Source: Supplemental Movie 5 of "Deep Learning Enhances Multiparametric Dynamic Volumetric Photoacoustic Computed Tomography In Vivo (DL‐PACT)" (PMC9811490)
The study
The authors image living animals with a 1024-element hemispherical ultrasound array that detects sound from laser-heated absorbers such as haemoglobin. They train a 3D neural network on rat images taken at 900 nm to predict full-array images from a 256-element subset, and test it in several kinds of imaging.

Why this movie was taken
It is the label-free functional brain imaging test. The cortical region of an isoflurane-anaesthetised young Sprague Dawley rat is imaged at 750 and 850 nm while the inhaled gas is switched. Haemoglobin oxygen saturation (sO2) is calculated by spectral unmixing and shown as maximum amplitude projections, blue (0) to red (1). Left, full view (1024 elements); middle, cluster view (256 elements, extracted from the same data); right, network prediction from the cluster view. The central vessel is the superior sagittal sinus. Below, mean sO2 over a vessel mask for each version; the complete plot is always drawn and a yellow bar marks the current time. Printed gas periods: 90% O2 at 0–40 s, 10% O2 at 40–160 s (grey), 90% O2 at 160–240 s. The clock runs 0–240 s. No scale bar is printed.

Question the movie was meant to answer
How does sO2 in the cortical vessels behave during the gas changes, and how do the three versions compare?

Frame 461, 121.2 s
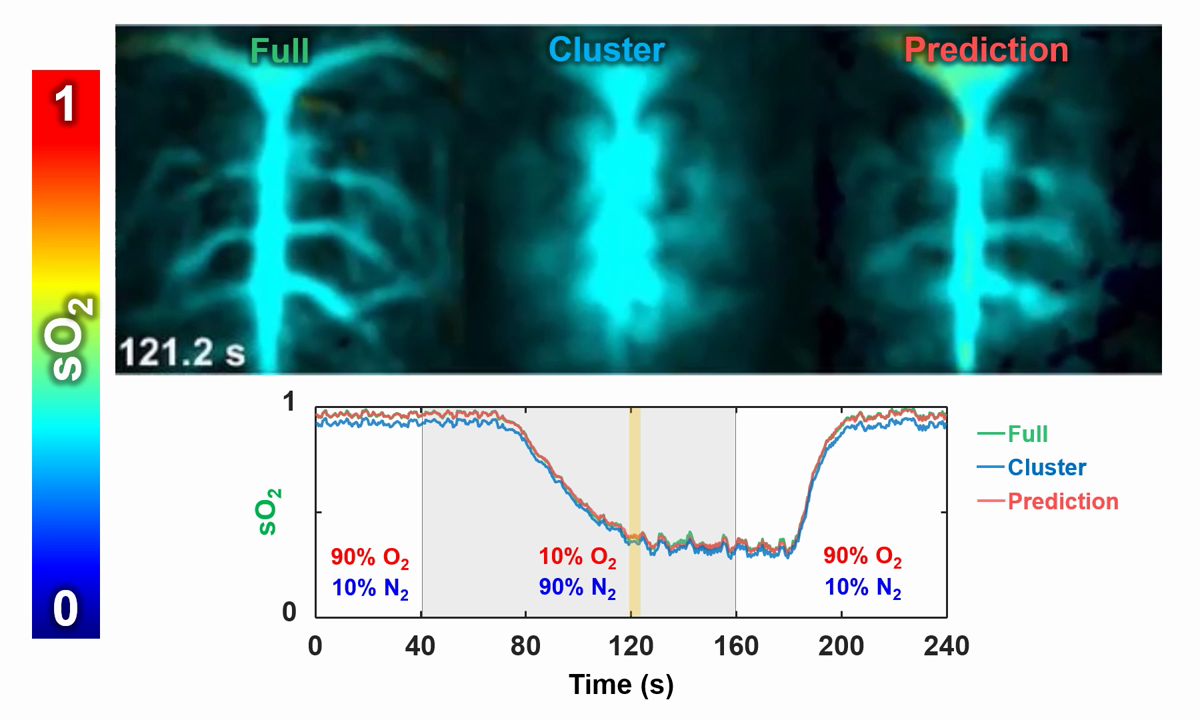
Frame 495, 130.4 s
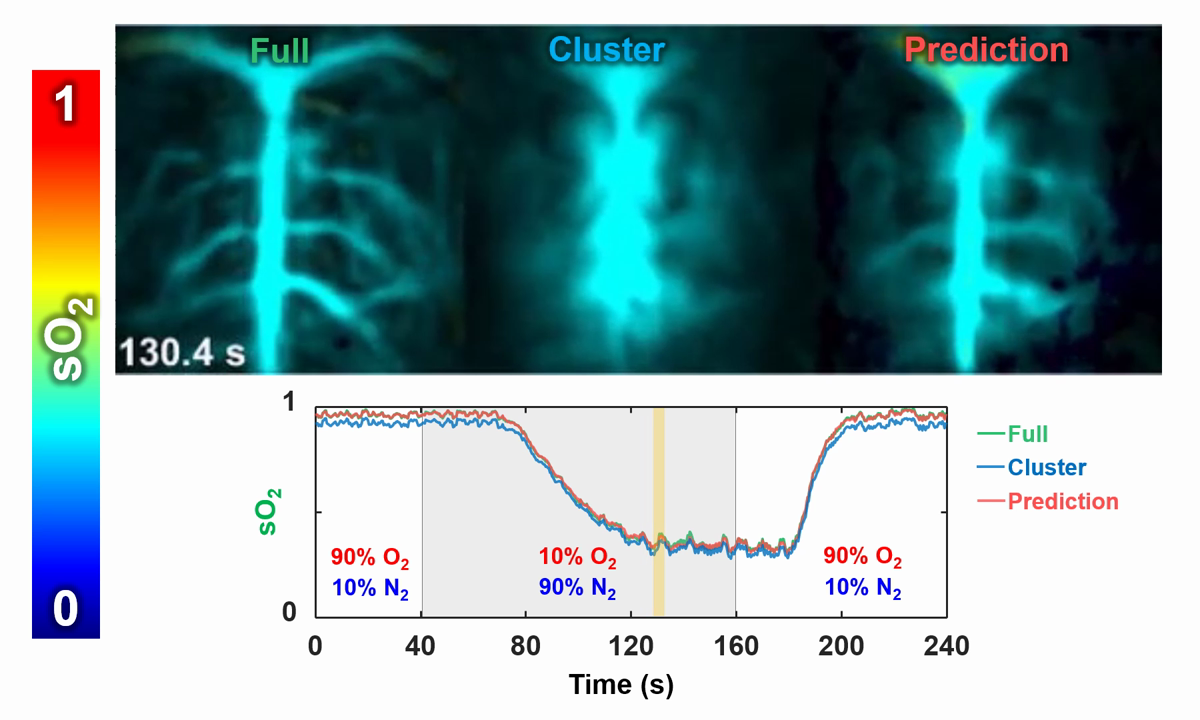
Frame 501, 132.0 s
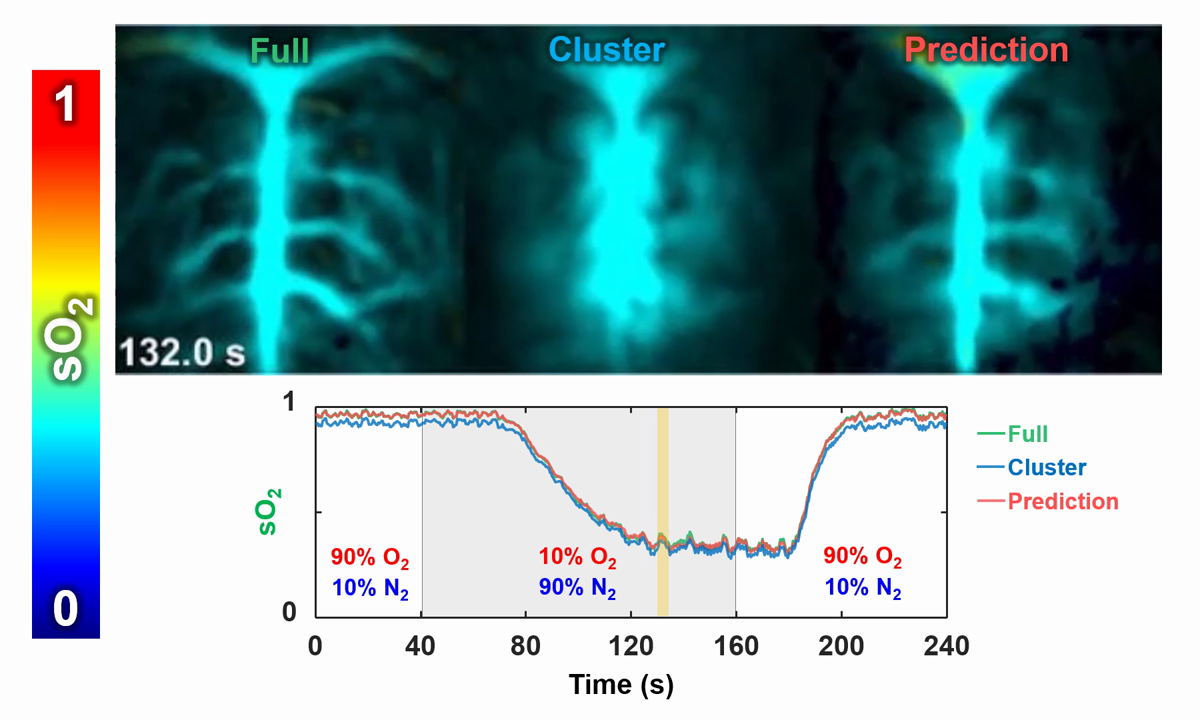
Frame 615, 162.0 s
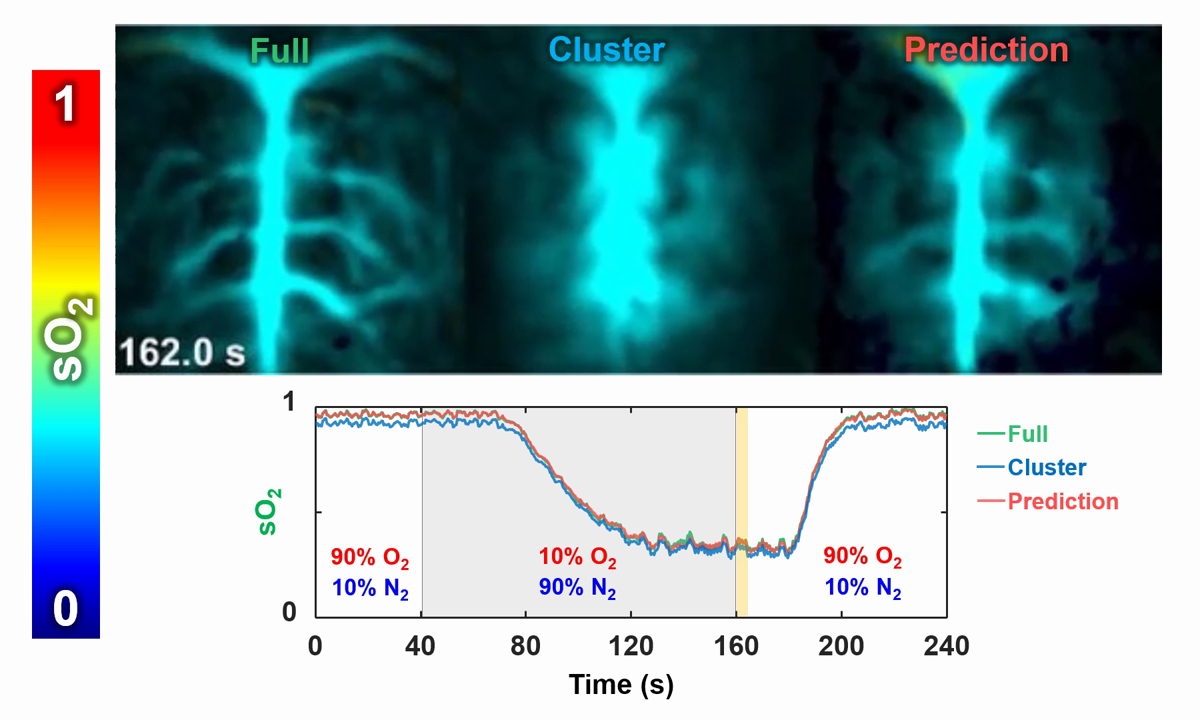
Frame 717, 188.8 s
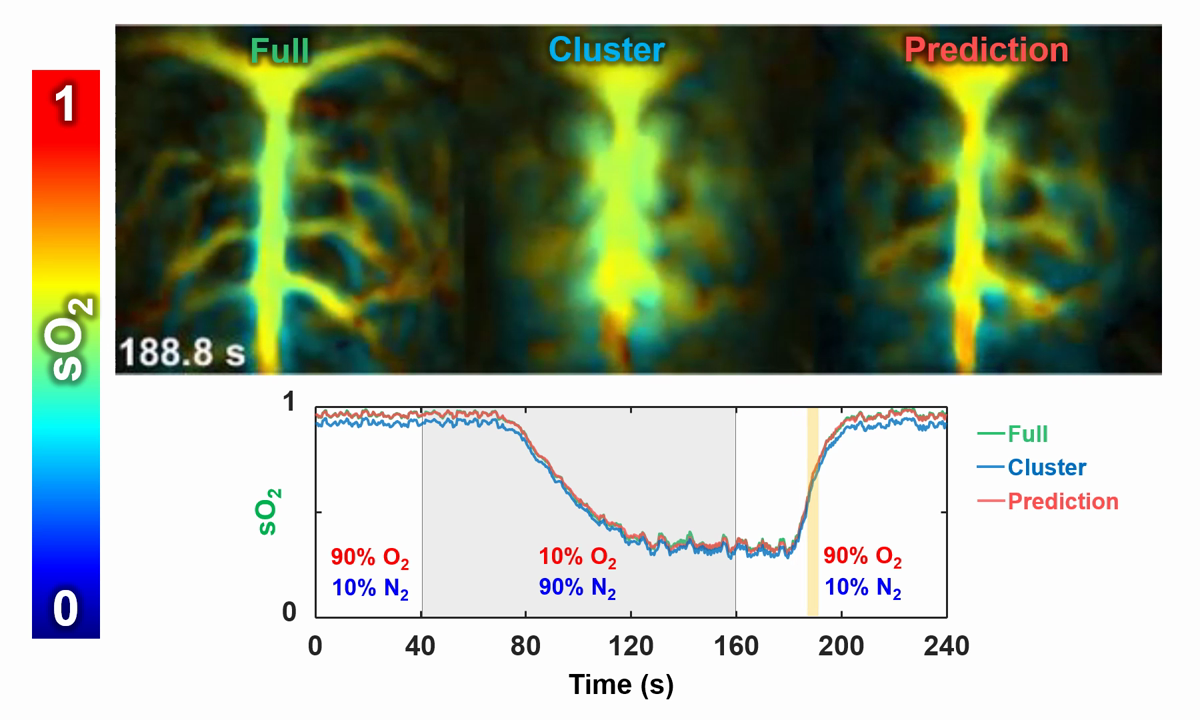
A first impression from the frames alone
The sinus outline broadens late in hypoxia and returns about 25 s after sO2 has recovered. Seen: the outline keeps its baseline width through most of the desaturation. It gains about a tenth from about 115-121 s, when mean sO2 is already near 0.4, stays broad through reoxygenation, and returns only around 218-230 s, although mean sO2 levels off near 204 s. Known: 10% O2 raises brain blood volume in anaesthetised rats. Inference: the late start and late release could reflect slow filling and emptying of compliant veins, driven by arteriolar dilation, CO2 or blood pressure rather than by venous saturation itself. The outline is as broad at high sO2 (about 204-218 s) as at low sO2, so it does not simply follow the sO2 display. A small head shift or overall signal gain remains a strong alternative.

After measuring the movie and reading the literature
Rim of brain sinus brightens in low oxygen
In one rat and one low-oxygen episode, the right edge of the main brain vein near its rear junction slowly became about 10% brighter and then faded around or shortly after the time oxygen returned, so the vein looked wider there although most of it did not widen.

The first reader saw the superior sagittal sinus widen late in hypoxia and stay wide about 25 s after saturation recovered. The tests that would settle the cause (unclipped single-wavelength volumes, depth registration, pressure and CO2, a second animal) cannot be run from this movie. What follows is one rat and one challenge.

A local change is real. Just rostral to the confluence, the thresholded full-view width is near 20 px before 75 s, 23.4 px at 160-185 s, 23.6 px at 204-211 s, and 20.3 px by 224-230 s. It is not the sinus as a whole: most of it is the right wall of the caudal third, and the rostral half shows no consistent change above about 1 px. The display clips the sinus core, so brightness and width are mixed. On the right caudal flank, a local gain fits better than an outward shift in 7 of 9 tests, with one near-tie and one against. I therefore read it as a dim rim becoming about 10% brighter. Three pixels are one voxel, in a system with 0.38-mm resolution.

Several results limit this. The left mirror region also brightens, by 3.7% in the full view and 6-7% in the other two. A blind grid finds 28 of 135 full-view tiles above +6% at 204-213 s, so the rim is a contiguous group among scattered others. A second spot beside a right side vein brightens more and does not fully return. A few side-vein ridges move by 0.7-1.4 px.

Global gain and in-plane shift still fail: full-view side-vein boxes are at 0.95-1.00 while the rim is at 1.11, and the panel moves at most 0.3 px.

The lag was overstated. The sinus core beside the rim keeps an orange tint until 209-218 s, and the rim passes half its fall at 219-222 s: a gap of 3-4 s in two panels and 12 s in the network output. Red clipping hides any later recovery, so a true lag is not established. The onset step at 115-122 s is shared by other tissue.

My best explanation, a little under even odds, is extra blood in the sinus margin or a small neighbouring vein. Raised blood volume and vein dilation in hypoxia are known. Slight tilt or deformation is a close rival, and a saturation-dependent unmixing error is possible. Compliance as the driver is untested.

The paper plots mean HbO, HbR and sO2, with no width or HbT trace found. The opened movies contain no gas challenge. This is a weak, single case of a known kind of response.

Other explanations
1. Small tilt, depth shift or tissue deformation, ~32%. For: panel shift of 0.2-0.26 px with a similar time course; bright and dark lobes beside a right side vein; brightening tiles scattered with dimming ones; one left vein ridge (L mid, x 100) drifts +0.9 px and ends at +1.4 px, and R mid x 232 goes from +0.8 to -0.7 px. Against: most ridges move <0.7 px; the right flank in the full view fits gain, not shift. Depth cannot be seen.
2. Unmixing, normalisation or colouring effect tied to sO2, ~18%. For: shared step at 115-122 s; local sO2 colour returns only at about 209-218 s, close to when the rim falls. Against: at 204-216 s the core is nearly baseline red while the rim is still high and full-view vein boxes are not.
3. True widening of the whole sinus, ~3%. Against: rostral sinus and left wall. Some small low-level shifts favour it.
4. Global gain or in-plane head shift, ~2%. Against: checks.

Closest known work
Nearest: PMC9110749 (opened), photoacoustic microscopy of mouse brain in systemic hypoxia; representative veins dilated 4.5%, arteries 3%. Same: photoacoustic, hypoxia, wider veins. Differs: mouse, cortical vessels resolved at ~10 um. Left as new: only a local, unresolved rim change at the caudal sinus and its timing, in one rat.
PMC2409813 (opened): anaesthetised rats at 10% O2, contralateral (striatal) blood volume +49%, reversed on reoxygenation; no sinus or fast time course.
PMC5855713 (opened): rats, cortical total haemoglobin rises gradually as inspired O2 falls; parenchyma.
PMC12245645 (opened): sinus saturation in hypoxic piglets; no diameter change in the passages read.
PMC9443457 (opened): sensory stimulation in rodents; no hypoxia passage found.
Searches 13, 14, 15, 21, 22, 27, 28, 32 showed no closer title.

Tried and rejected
Whole-panel registration: max 0.3 px. Local patch flow: noisy, no coherent in-plane motion. Side-vein ridge tracking: most <0.7 px, exceptions under rivals, L low window unusable. No repeated frames. Baseline difference map (35-65 minus 5-35 s): blank. Cluster row 330 widths invalid and dropped. My earlier 5-15 s lag, read by eye from a check, was replaced by the measured 3-12 s.

